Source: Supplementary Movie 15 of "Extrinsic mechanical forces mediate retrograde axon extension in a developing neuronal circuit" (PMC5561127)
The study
The authors film living zebrafish embryos between the 12- and 24-somite stages, while the olfactory placodes (paired clusters of neurons beside the brain) take shape. They track cells, disturb the cytoskeleton and use laser cuts to ask how cells move and how axons form.

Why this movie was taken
Nuclear shape can serve as a readout of mechanical stress, so the authors followed nuclei in the placode over time. It appears to be an unablated ngn1:gfp embryo injected with H2B-RFP mRNA, as in the matching figure; the full legend was not available. Green is GFP in early-born placodal neurons; magenta is nuclei. Dorsal view, confocal or multiphoton. The dashed white line is most likely the brain surface, with the GFP-positive placode on its right. A small black mark appears to tag a cell being followed. A title card comes first; the clock reads 170 min in the last frame. Frames are probably 10 min apart. Scale bar probably 10 µm, as in the figure.

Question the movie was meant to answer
What shapes do the nuclei of placodal cells have, and do shape and position change over time?

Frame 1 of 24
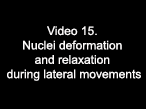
The zebrafish olfactory placode is a cluster of neurons that assembles beside the forebrain while the nose and its first wiring form. Its early-born neurons switch on ngn1, so GFP marks their cell bodies and any axons; H2B-RFP sits in chromatin and outlines nuclei of placodal and neighbouring cells alike. From other work, placodal cells first gather along the brain surface, then their cell bodies shift laterally, away from the brain, while axon tips stay attached near it, so that the axon is drawn out behind the moving soma.

What drives that shift is the open issue. A neuron could crawl outward using its own actomyosin, or be pushed or pulled by surrounding tissue. The nucleus is a useful gauge because it is the largest and stiffest organelle: squeezing or stretching transmitted through neighbours or the cytoskeleton can distort it, and it tends to round up when load falls. Shape alone cannot separate outside forces from the cell's own contractility, crowding or mitosis.

No cells are visible yet, so the placode's starting state is unknown. The title card announces nuclear deformation and relaxation during lateral movement, which is the authors' interpretation; the coming frames must show whether shape and position change together.

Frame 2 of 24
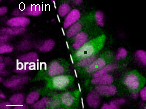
At the start, the placode is a tightly packed row of cells against the brain surface, and many of its nuclei are elongated, with their long axes pointing outward, roughly at right angles to that surface. One tagged ngn1-positive neuron has its oval nucleus close to the brain, while GFP-filled cytoplasm tapers laterally past it. The second tagged cell, with weaker GFP, has a similarly oriented oval nucleus. No distinct axon is visible in this plane.

This alignment would fit squeezing between side-by-side neighbours, stretching along the mediolateral axis, or simply the columnar form of crowded cells; one time point cannot separate them. Not every nucleus is elongated: a GFP-positive cell farther out has a nearly round one, so load or packing may differ with position. Several brain cells also express GFP, as expected because ngn1 marks neurogenic cells there too, and some brain nuclei are elongated, so elongation alone is not a placode-specific sign of stress.

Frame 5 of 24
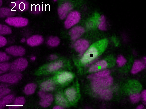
The two tagged placodal neurons stay elongated through the first 20 min, with no sign yet of rounding. The strongly ngn1-positive one keeps a narrow oval nucleus aligned with its tapered soma, and the two neurons end up about 2 µm closer as the thin nucleus wedged between them largely leaves view. That fits tight lateral packing, although the neighbour may simply have slipped out of the focal plane.

Lateral movement is not yet established. The strongly labelled neuron shifts outward by roughly 3 µm, mostly after 10 min, and its partner by less than 2 µm, but the bright GFP-positive brain cell beside them moves outward by a similar amount. Tissue drift could therefore explain much of the displacement. GFP extends a little medially behind the first nucleus without resolving into an axon.

One GFP-positive brain nucleus also goes from roundish to elongated, reinforcing that this shape is not placode-specific. The neighbouring nucleus just anterior to the tagged pair looks rounder, so local load or viewing angle varies between cells.

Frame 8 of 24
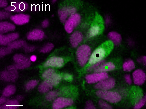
The two tagged neurons are now shifting laterally relative to nearby cells, with little rounding of their nuclei. The strongly ngn1-positive one moves about 3.5 µm outward and its partner about 4 µm, mostly before 40 min; the partner then pauses. The GFP-positive brain nucleus beside them and the elongated placodal nucleus just posterior show little net outward shift, so whole-tissue drift, which I favoured earlier, is now less likely.

Both nuclei stay elongated along the outward axis, and the partner's becomes narrower and more tapered. That fits continued squeezing or stretching, though the wedged nucleus has reappeared and overlaps its medial end.

The first neuron's soma narrows medially into a GFP-filled tail reaching toward the brain surface, perhaps an early axon if its medial end is anchored while the soma moves. Its anterior neighbour slides posteriorly beside this tail and becomes oval, elongated roughly along the brain surface, so it may be filling space the soma leaves.

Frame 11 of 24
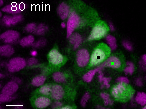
The two tagged neurons now diverge, with one holding position while its nucleus broadens and the other pushing on with a tapering nucleus. The strongly ngn1-positive neuron makes almost no net outward progress over these 30 min, and its nucleus goes from about 1.6 to 1.4 times as long as wide as the soma shortens, consistent with load easing, though rotation could look similar. Its bright medial tail ended about 2 µm from the brain surface at 50 min and ends about 8 µm away at 80 min, so it has withdrawn, thinned or left the plane.

The partner's nucleus shifts about 4 µm outward and looks like a teardrop at 70 min, with a thinner medial tail at 80 min. The tail at 70 min occupies the place the wedged nucleus held 10 min earlier, and that nucleus can no longer be told apart, so only part of it may be the partner's own. Any true taper probably means a squeezed rear behind a freer head.

The anterior GFP-positive neuron's nucleus also tapers medially. The bar-shaped nucleus just posterior to the pair becomes a shorter wedge whose tip abuts a clumped nucleus, so together they look bent. At least three nuclei posterior to the pair have clumped chromatin at 80 min, including that of a rounded GFP-positive cell now lying farther inward, as expected of cells entering mitosis.

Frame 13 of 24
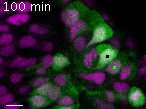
The tagged neurons now swap behaviour: the partner's nucleus goes from teardrop to nearly round as it stalls, while the strongly ngn1-positive neuron resumes outward movement. The partner's tail shortens by 90 min and is almost gone at 100 min, as expected if its rear has cleared a tight spot or cytoskeletal load has fallen, or if an overlapping nucleus has left the plane. The just-posterior nucleus becomes a bar again, then draws out a medial taper of its own.

The strongly positive neuron shifts about 5 µm outward, against less than 1 µm for its anterior neighbour. Its nucleus is broad at 90 min and oval again at 100 min, so the relaxation I noted was temporary. Its visible tail moves with it, giving no evidence of an anchored axon on this cell.

The nucleus behind it also moves outward about 4 µm as its chromatin clumps strongly, suggesting early mitosis, so a swelling, rounding neighbour could be pushing the neuron, or merely filling space behind it. The posterior GFP-positive cell shows compact, plate-like chromatin at 90 min, strengthening mitosis as the reason for its rounding.

Farther back, a thin GFP-positive process resolves at 100 min, running mediolaterally through the placode and ending near the brain surface. It is probably an axon, though its parent soma is not yet clear.

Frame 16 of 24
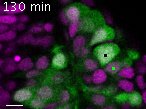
Both tagged neurons have paused, each within about 1 µm of its position at 100 min, yet their nuclei keep changing, so shape is not tied simply to lateral progress. The strongly ngn1-positive neuron's nucleus tapers medially at 110 min, then becomes broad by 120–130 min as the soma rounds and its tail disappears from this plane. The partner's nucleus, nearly round until 110 min, lengthens at 120 min, so its earlier relaxation did not last; renewed crowding or rotation could explain that.

Meanwhile the posterior placode shows what is probably axonal wiring. By 120 min a GFP-positive process about 25 µm long runs from the posterior GFP-positive soma to within a few micrometres of the brain surface, the arrangement known from retrogradely extending olfactory axons (PMC11666240). That cell's chromatin decondenses by 120 min with no obvious sister, leaving its suspected division unconfirmed.

The just-posterior nucleus rounds up from its teardrop while its head moves little; its bent look at 110 min includes a dimmer second nucleus curving in behind it. The anterior neighbour loses its long, thin tip. Mitosis of the cell behind the strongly positive neuron is now supported: at 110 min two compact chromatin masses lie about 10 µm apart, roughly along the brain surface, followed by small nuclei. That division probably rearranged local packing.

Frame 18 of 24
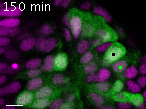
Both tagged neurons resume lateral movement, ending the pause, and again their nuclei respond differently. The strongly ngn1-positive one shifts nearly 5 µm outward in two similar steps while its broad nucleus lengthens into an oblique oval; the partner travels about 4 µm with its nucleus still oval, about 1.4 times as long as wide, though its medial point blunts. The medial brain neuron hardly moves, so simple drift is unlikely, although cells just posterior and lateral to the pair also advance 2–3 µm, suggesting a partly collective shift.

An ngn1-negative nucleus slips the other way. It lay as a thin sliver between the strongly positive neuron and its anterior neighbour, and it shifts about 4 µm medially through that gap as it widens into a wedge. The two cells may be exchanging places, the outgoing neuron freeing space behind it, although a change of focal plane could add to the widening.

GFP trails faintly medially from the tagged neuron without resolving into an axon. In the posterior placode the mediolateral process is now lost in a broad GFP-positive band reaching toward the brain, with another GFP-positive soma beside it.

At the anterior end, a GFP-positive nucleus moves about 7 µm posteriorly as it goes from round to elongated along that path. Deformation therefore also accompanies anteroposterior movement.

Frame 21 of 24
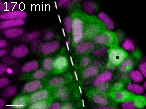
Both tagged neurons finish the recorded period still moving laterally, and the strongly ngn1-positive one rounds up as it goes. Its nucleus changes from an oblique oval at 160 min to nearly circular at 170 min, while the soma broadens and keeps only a short medial corner. It gains about 2 µm outward, mostly in the last 10 min, while also sliding slightly posteriorly; the partner moves about 4 µm more steadily. The GFP-positive brain neuron does not move outward, so this is real separation from the brain, leaving the nuclei roughly 26 and 31 µm from the dashed boundary. Rounding fits release from squeezing, or rotation.

The partner's nucleus is nearly round at 160 min, then becomes an oval tilted away from its direction of travel, perhaps through contact with neighbours. The ngn1-negative nucleus continues about 3 µm medially and flattens behind the strongly positive neuron, which supports a cell passing inward through the gap; its dimming suggests it is also leaving the plane.

The anterior GFP-positive nucleus lengthens into a rod parallel to the brain, so deformation persists elsewhere. No axon resolves on the tagged neurons, whereas the broad GFP-positive band in the posterior placode still reaches toward the brain. Shape alone cannot identify the force.

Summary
In the olfactory placode, early ngn1-positive neurons move away from the brain within a crowded tissue that can deform their nuclei. At the start, both tagged neurons had oval nuclei pointing outward. Drift confused the first 20 min, but by 50 min both were moving outward relative to neighbours.

They then moved in steps. Around 70–80 min the partner advanced with a teardrop-like nucleus, which was nearly round by 100 min; the strongly ngn1-positive neuron stalled as its nucleus widened, then advanced with an oval nucleus. Both paused from 100 to 130 min and moved again until 170 min, ending about 26 and 31 µm from the dashed boundary, the first nucleus almost circular and the partner's slightly oval. From 20 min they travelled roughly 14–16 µm, while some medial cells made little outward progress.

Crowding or cytoskeletal tension probably deforms the nuclei, which recover when load falls. The strong neuron's medial tail came within about 2 µm of the brain surface at 50 min and then shortened, so no anchored axon resolved on it. Farther posteriorly, however, a GFP-positive process about 25 µm long linked a soma to the brain edge by 120 min, probably an axon.

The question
Placodal nuclei are oval, tapered, teardrop-shaped, rod-like or nearly round, and both shape and position change within 10–20 min. The movie answers this descriptive question clearly for the tagged neurons. Frames 5 and 21 show elongated and later rounder, more lateral nuclei. The teardrop and its recoil in frames 10–13 are less secure, because a neighbouring nucleus lay where its tail appeared.

It only partly supports linking deformation to lateral movement. Shape also changed during the pause (frames 13–16), rounding accompanied the strong neuron's last movement, and brain nuclei elongate too. Two tagged cells in one view cannot exclude rotation, and shape cannot separate external pushing or pulling from the neuron's own actomyosin.

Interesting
A cell behind the strongly positive neuron apparently divided around 110 min. Its chromatin clumped at 90–100 min, just as that neuron advanced 5 µm, and both tagged neurons paused afterwards. Mitotic rounding might push neighbours. I am fairly confident of the division, but not of any effect; ablating dividing cells, or blocking mitosis while tracking neighbours, would test it.

An ngn1-negative nucleus beside the strongly positive neuron slipped medially by about 7 µm between 130 and 170 min, while that neuron went outward. They may be exchanging places, so lateral movement need not be a uniform tissue shift. The path is fairly clear, the cause is not; membrane labelling in 3D would show whether it crawls or is displaced.

An anterior GFP-positive nucleus moved posteriorly at 140–150 min and became a rod parallel to the brain by 170 min. It may be squeezed in a different stress direction. The shape is clear, the cause uncertain; 3D nuclear segmentation and nearby laser cuts could reveal it.

A small, very bright H2B body lies among brain cells from 30 to 60 min, at 80 min and again from 120 to 170 min, mostly farther from the placode later but moving back at times. It could be condensed chromatin from a dying cell, perhaps carried by a phagocyte. I am moderately confident of condensation, but unsure it is one object; a live caspase reporter, phagocyte marker and faster imaging would test this.

